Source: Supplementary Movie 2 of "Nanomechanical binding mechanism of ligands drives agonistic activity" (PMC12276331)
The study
The authors use single-molecule force spectroscopy on living cells and high-speed atomic force microscopy (HS-AFM) of purified molecules to compare how anti-CD40 antibodies and the trimeric ligand CD40L interact with human CD40.

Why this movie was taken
It is part of the description of CD40 alone, with no antibody or ligand added. The sample is the purified extracellular part of human CD40 (residues 20-190, His6-tagged), diluted to 10 nM, placed on nickel-treated mica and imaged in HEPES buffer. There are no cells and no fluorescent marker; the image is surface topography, where brighter normally means higher (no colour scale is shown). Single panel. White text labels give the authors' name for the oligomeric state of an object; the first frame carries the label "octamer". Printed clock 0.000 to 3.150 s, 11 frames, so about 0.3 s apart. Scale bar 10 nm; the field is about 30 nm wide.

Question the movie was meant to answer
How do CD40 assemblies on the surface behave over time, and does their size, shape or position change?

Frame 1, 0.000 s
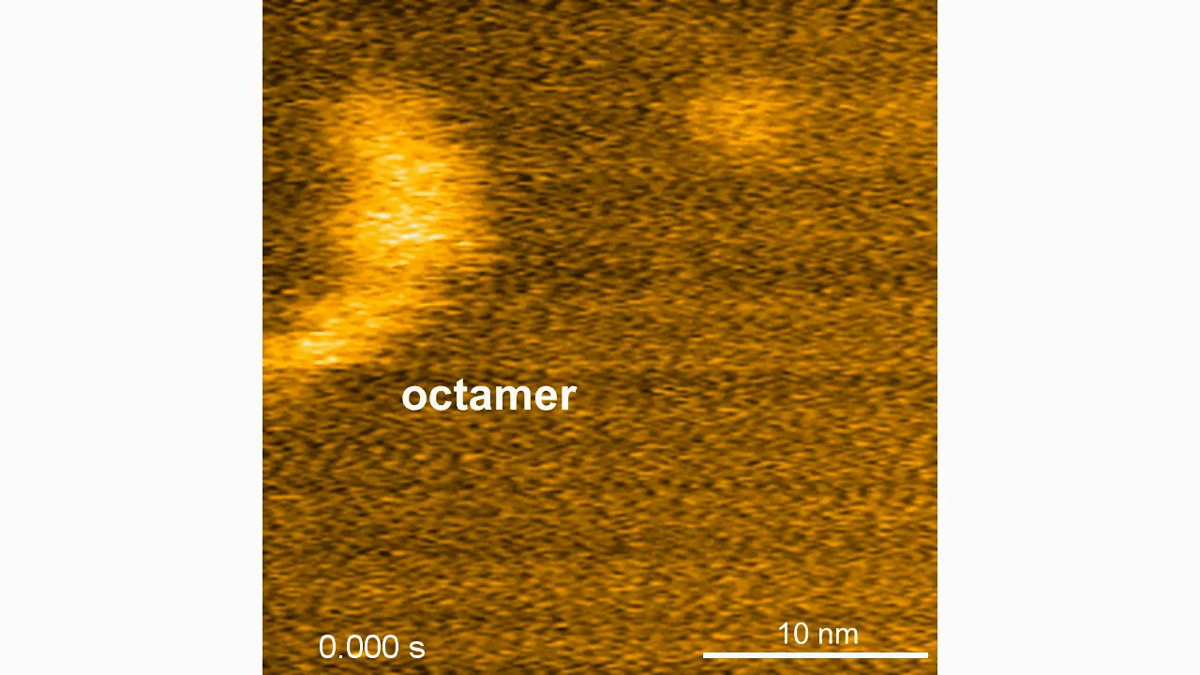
CD40 is a TNF-receptor-family protein of B cells, dendritic cells and macrophages. Its extracellular part is a slender chain of cysteine-rich domains. On cells, trimeric CD40L gathers receptors together, so their cytoplasmic tails recruit TRAF adaptors and activate pathways such as NF-κB. CD40 can also form non-covalent dimers before ligand arrives, with its most distal cysteine-rich domain implicated in the contact [PMC5386471]. Here only the ectodomain is present, without membrane anchor, tail or ligand, so any assembly must come from contacts between ectodomains, perhaps helped by the surface. The His tag probably holds the protein to nickel-treated mica loosely enough to allow some movement. The movie asks whether such assemblies hold together, rearrange, move or exchange subunits over about three seconds.

At the start, CD40 is already self-associated: an irregular, bent assembly at least 14 nm long has a tall, broad body and a narrower arm running out of the field, so its full extent is unseen. The authors call it an octamer; individual subunits are not resolved, so I cannot confirm the count. A lower, unlabelled particle, about 4–5 nm across, lies roughly 15 nm away across bare mica. Its footprint is only about a fifth of the assembly's, so it could be a single CD40 or a small oligomer, and nothing yet shows whether it came from the larger assembly or will join it.

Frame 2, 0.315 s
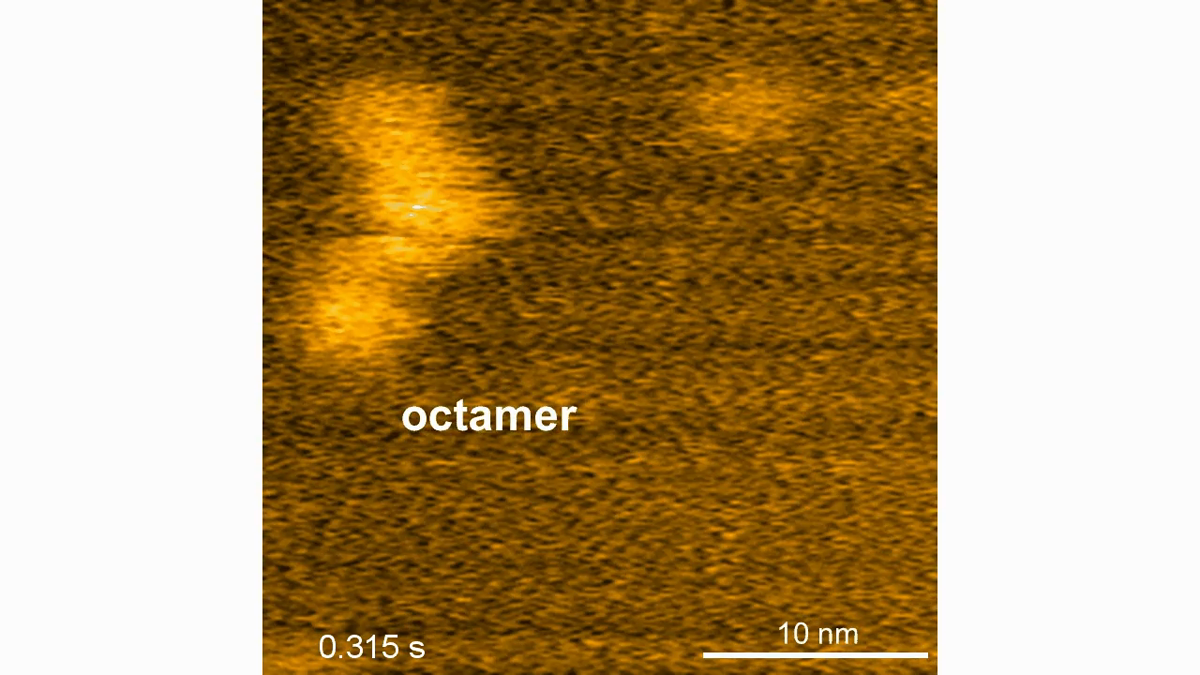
The CD40 assembly changes shape within a third of a second without coming apart, which suggests that the contacts holding its ectodomains together are flexible. The narrow arm that ran out of the field has become a rounded lobe about 5 nm across, drawn in toward the body. A waist about 3–4 nm wide still joins them, standing only a little lower than the lobe, so the lobe is at this moment firmly part of the assembly rather than hanging on by a thread. The body keeps its place but leans more; its height above the mica does not fall, so nothing indicates that its receptors have lain down.

Probably one or a few receptors pivoted or folded back while still attached, with thermal motion enough to drive this on a loosely binding surface. I cannot exclude that a part beyond the edge detached, or that the scanning tip pushed the arm. The whole assembly now seems to lie in view, and the authors still call it an octamer.

The separate small particle stays almost in place, so nothing yet suggests exchange with the assembly.

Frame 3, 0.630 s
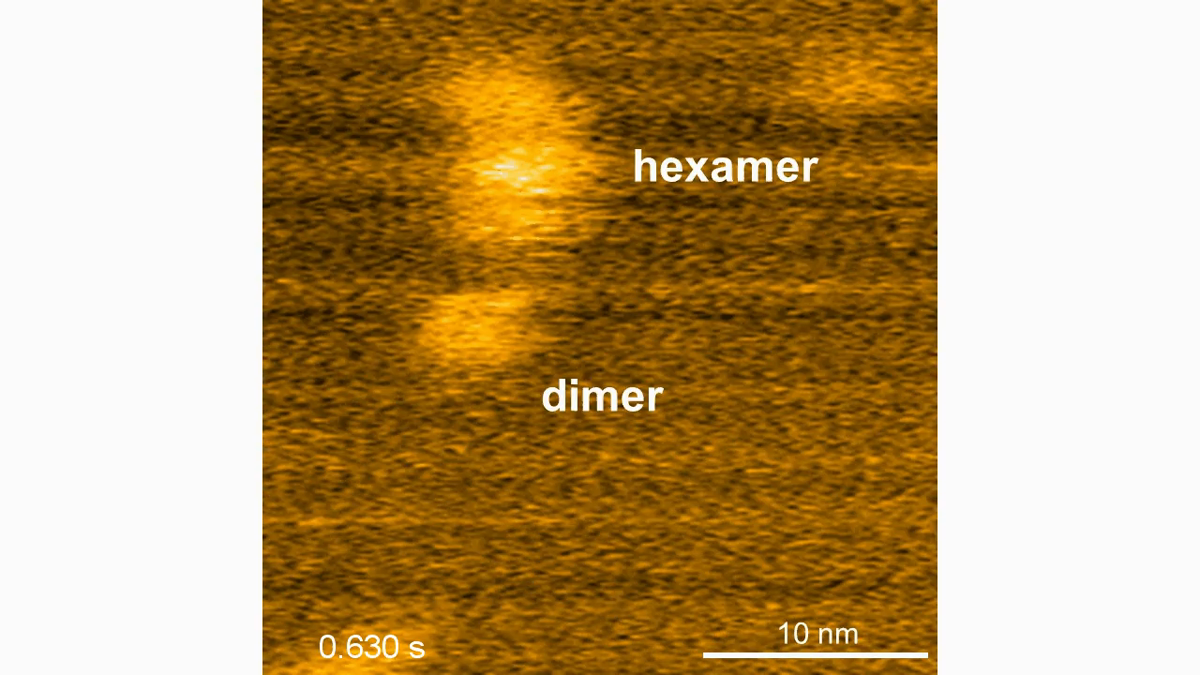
The CD40 assembly comes apart: the rounded lobe loses its waist to the body and now lies as a separate particle, with a gap of about 1–2 nm between them. The gap falls nearly, but not quite, to the level of bare mica, which so narrow a space between tall edges could do under a blunt tip. The authors relabel the pieces hexamer and dimer, which adds up to the octamer; subunits are still not resolved, but the freed piece covers about a quarter of the combined footprint, as two of eight would. A joint that stood nearly as high as the lobe has gone within 0.3 s, so it was probably a non-covalent contact, and the previous bending may have been a step toward its rupture. That the lobe leaves as one piece suggests tighter pairing within it than at the break. Thermal motion could be enough, but a push from the tip remains possible; in other work the HS-AFM tip pulls apart even streptavidin and biotin [PMC7496922].

The remaining body is straighter and more evenly filled out, perhaps because its receptors repacked after losing the lobe.

Both pieces and the distant small particle shift about 5 nm the same way, so most of that travel is probably stage drift; only the widening between the pieces reports CD40 movement. The same drift brings the edge of another unlabelled particle into the field, beyond the dimer. One frame cannot show whether the two pieces will rejoin.

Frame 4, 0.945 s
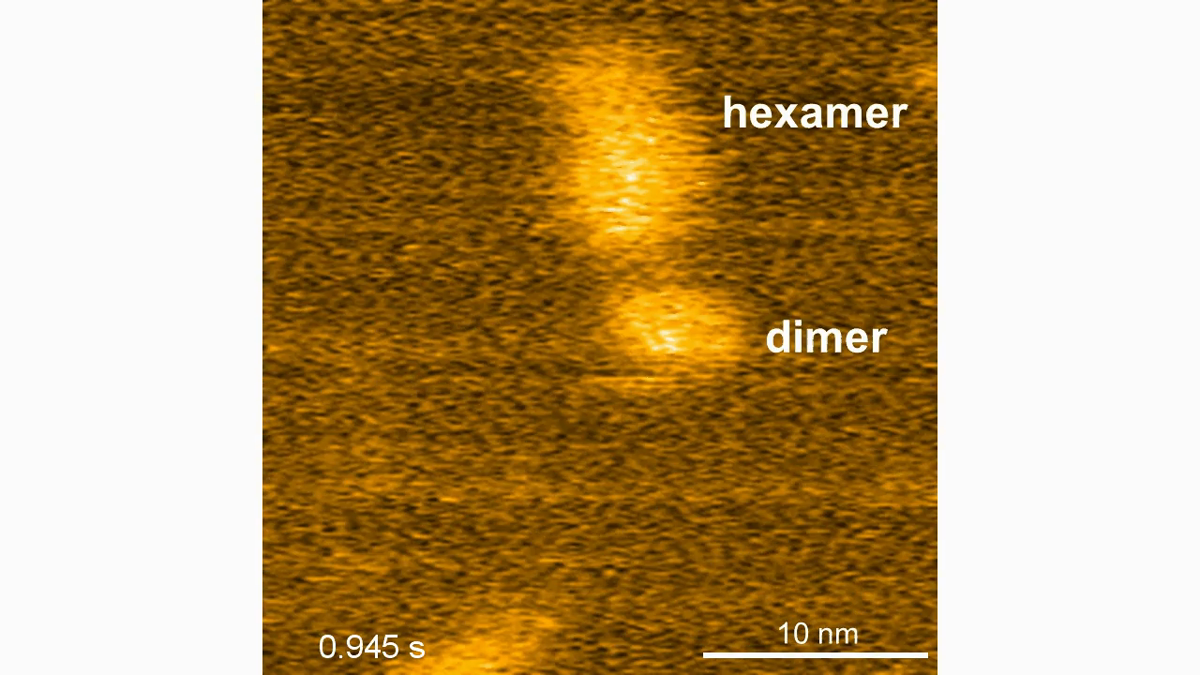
The CD40 dimer keeps its own outline but moves around the hexamer's end while staying almost in contact, so the released pair is mobile on the mica and not yet clear of its former partner. The hexamer and the particle entering the field beyond the dimer both shift about 5 nm the same way, which is again mostly drift. The dimer travels nearly 9 nm, leaving about 4 nm of its own motion, from one side of the hexamer's end to the other. Probably its His-tag contacts with nickel let go and re-form, so it slides or hops, though the tip could have pushed it.

The gap has if anything narrowed to little over 1 nm, and its floor now stands well above bare mica, at nearly half the height of the two pieces. A weak or transient contact may therefore be holding the pair nearby, but a blunt tip also fills in so narrow a gap, so this is not clear evidence of rejoining.

The dimer also looks broader but no taller, perhaps because its ectodomains reoriented or moved during the scan; the unchanged label argues against subunit gain but does not prove it. The hexamer lengthens slightly and its high points spread along its axis, consistent with continued internal flexibility. The small particle seen beside the octamer has been carried to the field edge by the drift, so it can no longer be followed properly and is not the one now entering.

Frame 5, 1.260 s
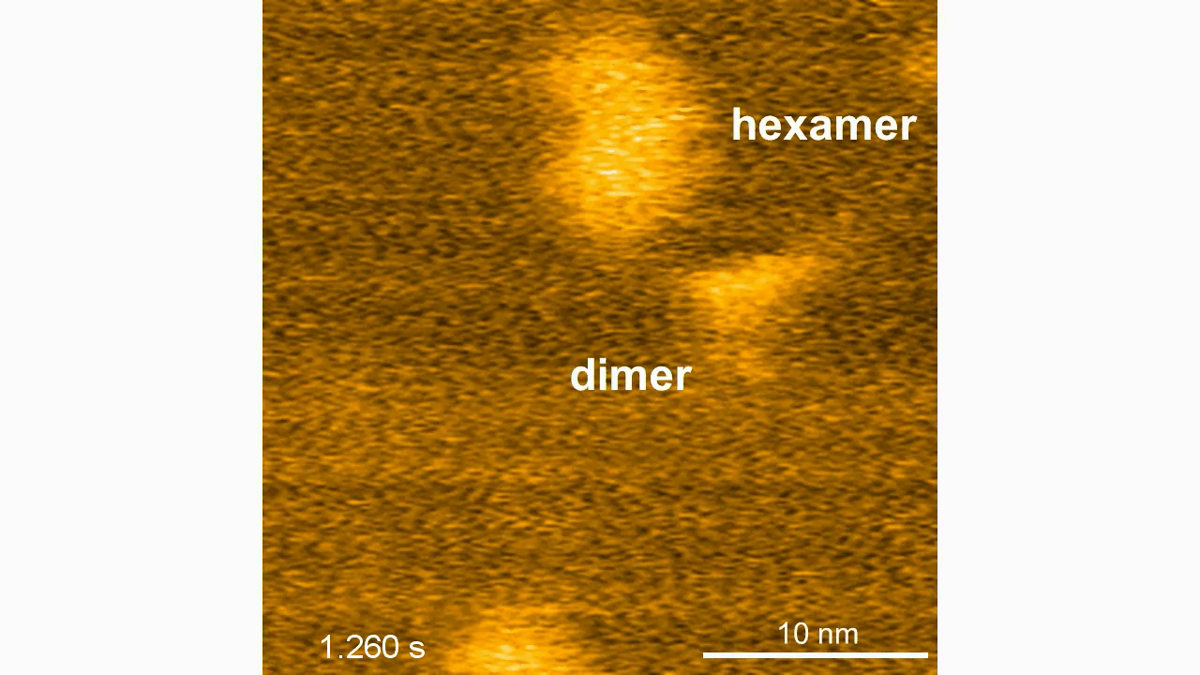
The freed CD40 dimer changes shape and moves further from the hexamer. The hexamer stays within about 1 nm of its place, so drift is now small and nearly all of the dimer's roughly 3–4 nm shift is its own motion. The gap widens to about 3 nm and now falls to bare mica, so any contact that lingered a moment ago has been lost.

The compact dimer becomes splayed, with one arm pointing away from the hexamer and a fainter one roughly across it. Probably the two slender ectodomains have opened out while still joined near one end, though the arms are not resolved as individual receptors. The dimer also looks lower, but the hexamer loses at least as much apparent height in this frame, so the dimming does not show that the dimer's receptors have lain down. Movement during the scan, or a tip push, could also draw out such a shape.

The hexamer keeps roughly its outline and its label, so its contacts hold while the dimer reorganises.

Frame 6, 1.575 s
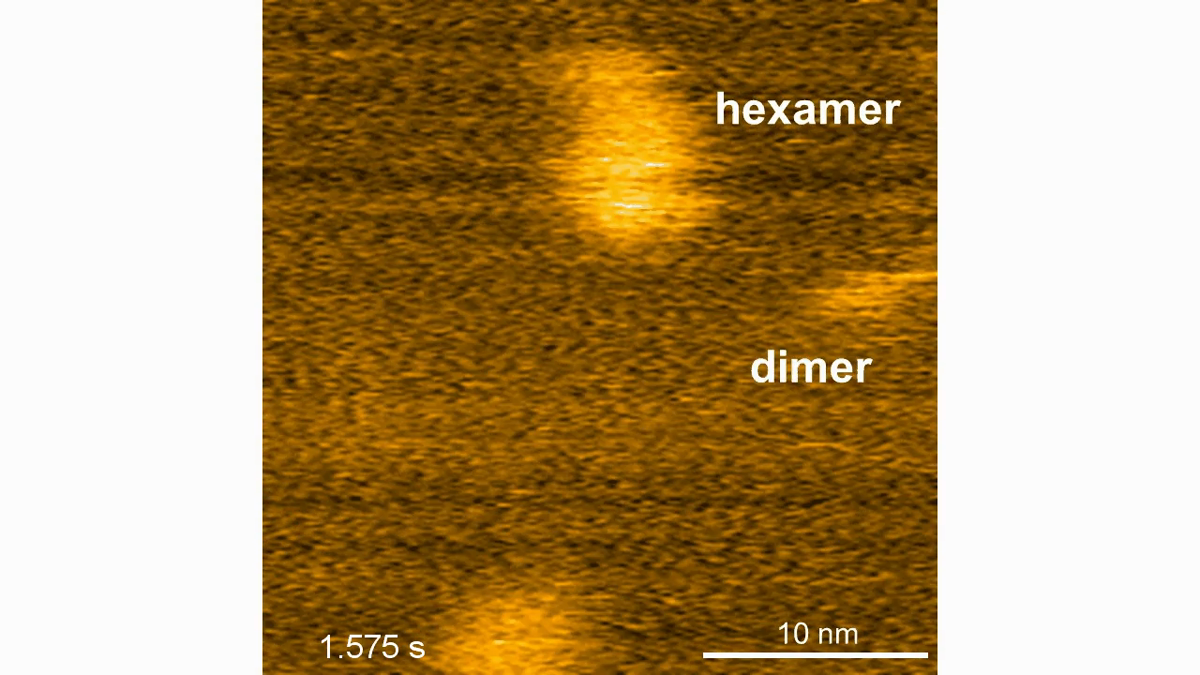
The CD40 dimer keeps moving away from the hexamer, so their separation now looks like dissociation rather than a brief opening. The dimer's near edge shifts about 6 nm while the hexamer moves less than 1 nm, so nearly all of this is its own motion, and the bare gap doubles to about 6 nm. At that distance a direct contact between them is unlikely. The dimer moves the way its longer arm pointed, perhaps because that arm gripped the nickel-treated surface and the rest followed. The motion also runs along the fast scan direction, so a tip push remains a real alternative.

The dimer's fainter arm is gone, leaving one elongated body that reaches the field edge and is now clearly lower than the hexamer. The two ectodomains may have folded back alongside each other and lie flatter, but part of the pair may be out of view.

The hexamer stays whole and keeps its label. Its high points gather at the end nearer the dimer, while the far end narrows only slightly and loses no height, which fits continued flexing without subunit loss.

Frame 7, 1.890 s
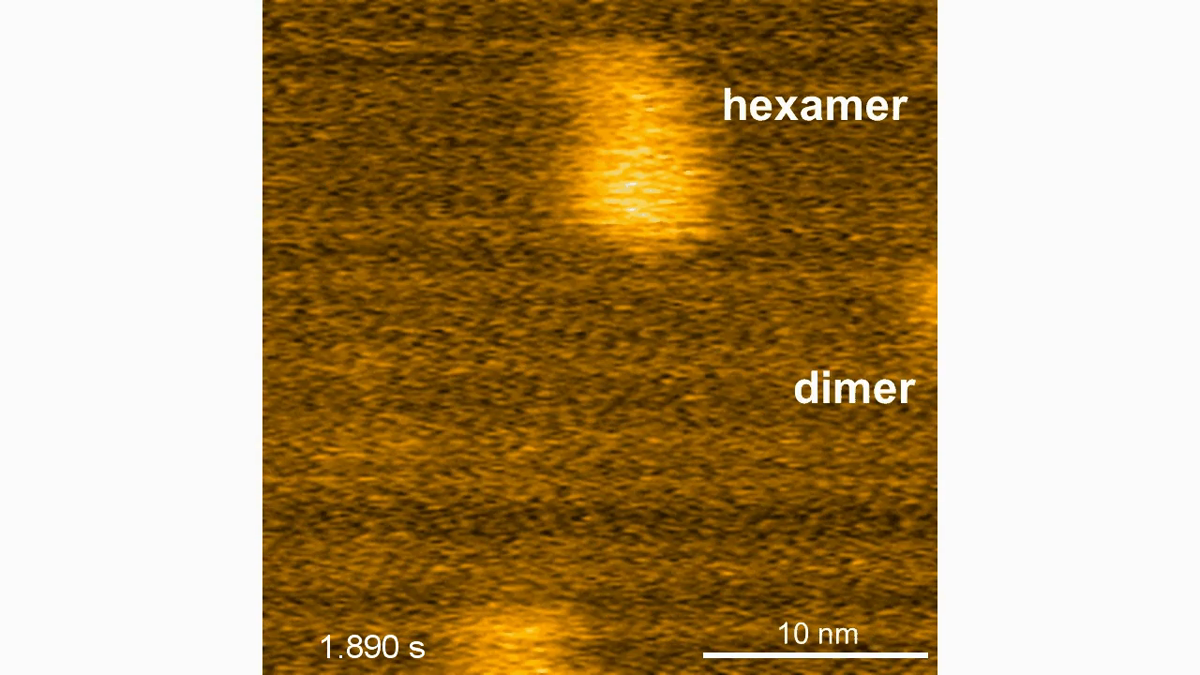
The CD40 dimer goes on separating from the hexamer, which strengthens the case for dissociation. Its near edge retreats another 4 nm or so and the bare gap widens to about 9 nm, while the hexamer and the larger unlabelled particle at the opposite field edge stay within about 1 nm, so this is not drift. A few nanometres per 0.3 s is far slower than free diffusion in solution, so the pair is probably still held to the mica, letting go and regripping through its His tags. Three successive moves in much the same direction could occur by chance, but also fit a tip pushing the most weakly held particle.

Most of the dimer now lies outside the field, so its shape and whether its two receptors remain paired cannot be judged.

The hexamer keeps its size and label without its partner. Its high points still lie mostly toward the end the dimer left and its far end is unchanged, so no subunit loss follows the dimer's departure.

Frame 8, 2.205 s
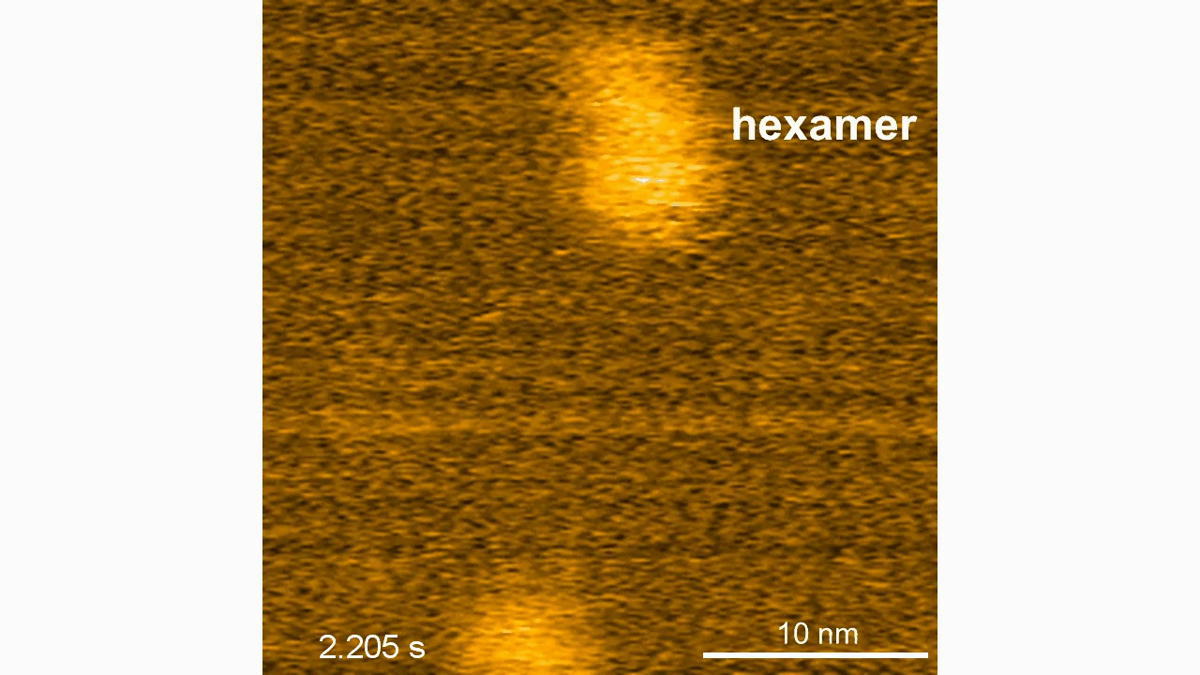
The CD40 dimer has now left the imaged area: the last sliver at the field edge is gone and only bare mica remains there. Having moved outward in the preceding frames, it most likely slid or hopped a little further across the surface, but it could equally have released its nickel contacts and gone into solution; the frame cannot separate these. About 1.6 s after the split, neither it nor another receptor has rejoined the hexamer, but with the dimer out of view any later rebinding can only be judged from the hexamer itself, so this does not show that the loss is irreversible.

The hexamer persists with its label, position and roughly 10 nm length, changing only in where its high points lie, no more than in earlier frames. Its remaining contacts, or its more numerous His-tag anchors, probably hold it more firmly than the dimer was held. The larger unlabelled particle at the field edge shifts by less than 1 nm and stays well apart, so it shows no exchange with the hexamer.

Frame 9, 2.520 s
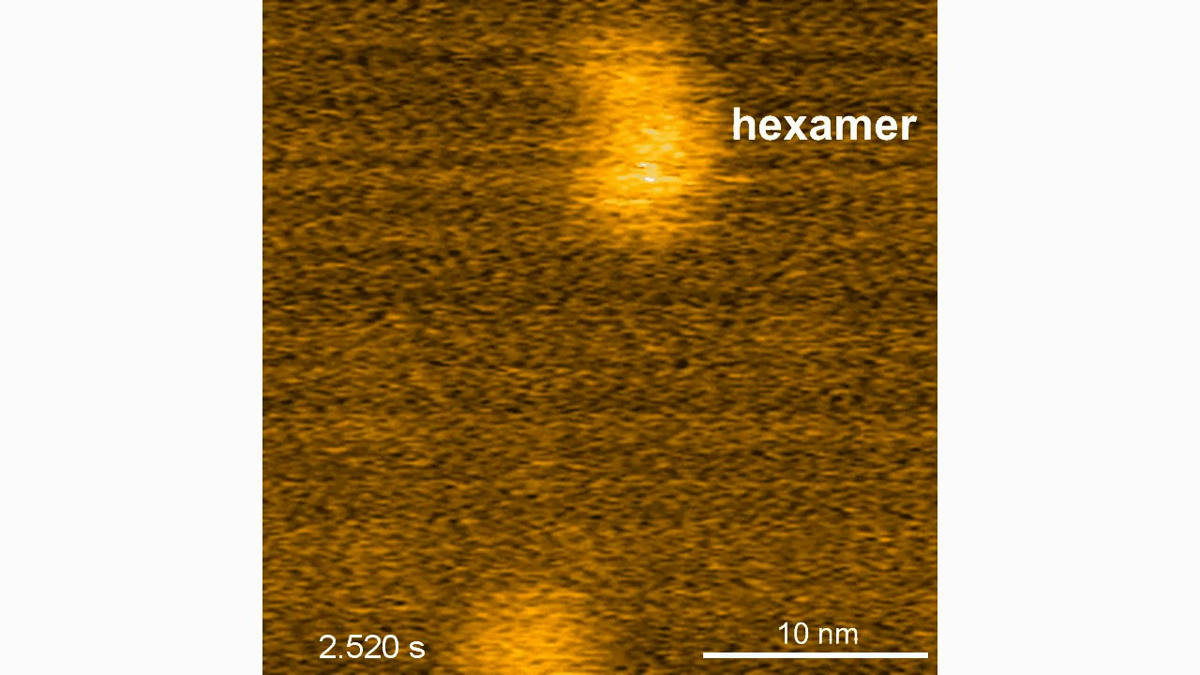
The CD40 hexamer does not visibly change state over this interval. It keeps its label, its position, its footprint and its length of roughly 10 nm. Its outline is nearly the same and its high points differ only within the earlier frame-to-frame flicker, which probably reflects ectodomains shifting within an intact assembly, or noise in tip tracking. The hexamer has now lasted about 1.9 s since it was first seen apart from the dimer, under repeated scanning, so losing two receptors did not set off rapid further disassembly.

No dimer reappears on the bare mica, and the larger unlabelled particle at the field edge stays put relative to the hexamer. Neither the lost pair nor another receptor has rejoined the hexamer so far.

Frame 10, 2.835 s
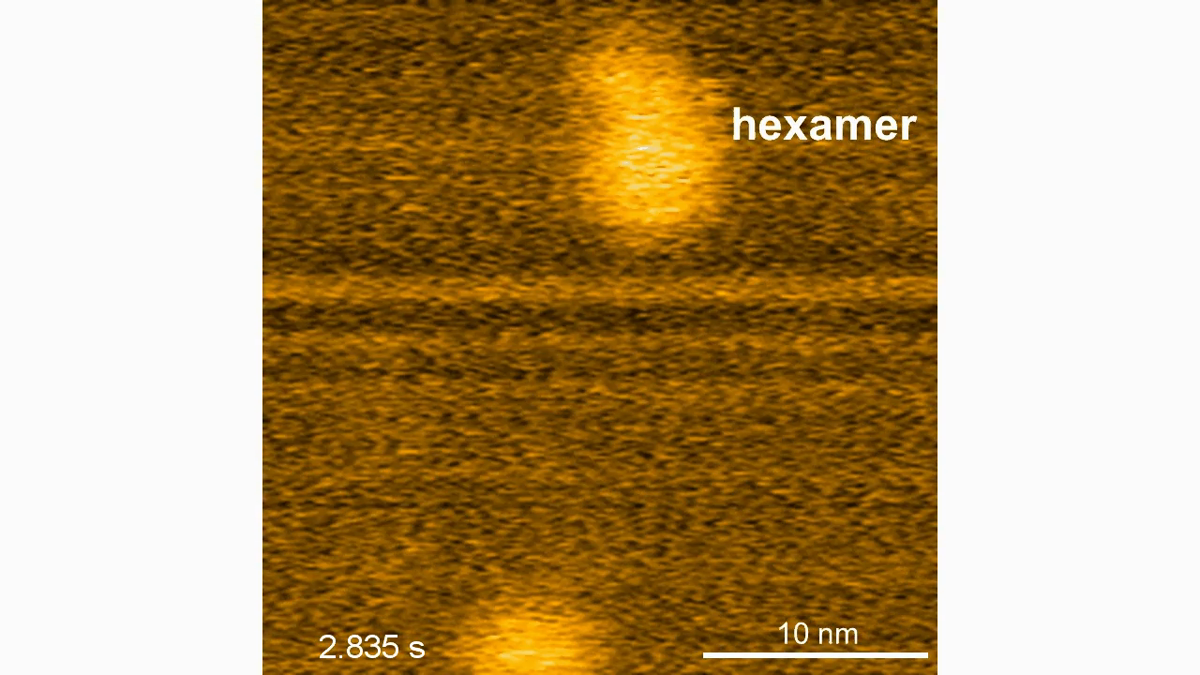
The CD40 hexamer remains a single assembly, now about 2.2 s after it was first seen apart from the dimer, with the same label, place, footprint and length of roughly 10 nm. Its high points, clustered in the half nearer the larger unlabelled particle in the last frame, now spread more evenly along the body, while the outline neither fills out nor shrinks. This stays within the usual flicker, so it fits ectodomains tilting or shifting around a lasting set of contacts, though tip-tracking noise could contribute. No subunit visibly leaves or joins.

The band across the mica between the hexamer and that particle spans the whole field along the scan lines, so it is a brief height disturbance of the scan, not protein bridging them. The particle shifts by less than 1 nm and stays separate, which again gives no sign of subunit exchange.

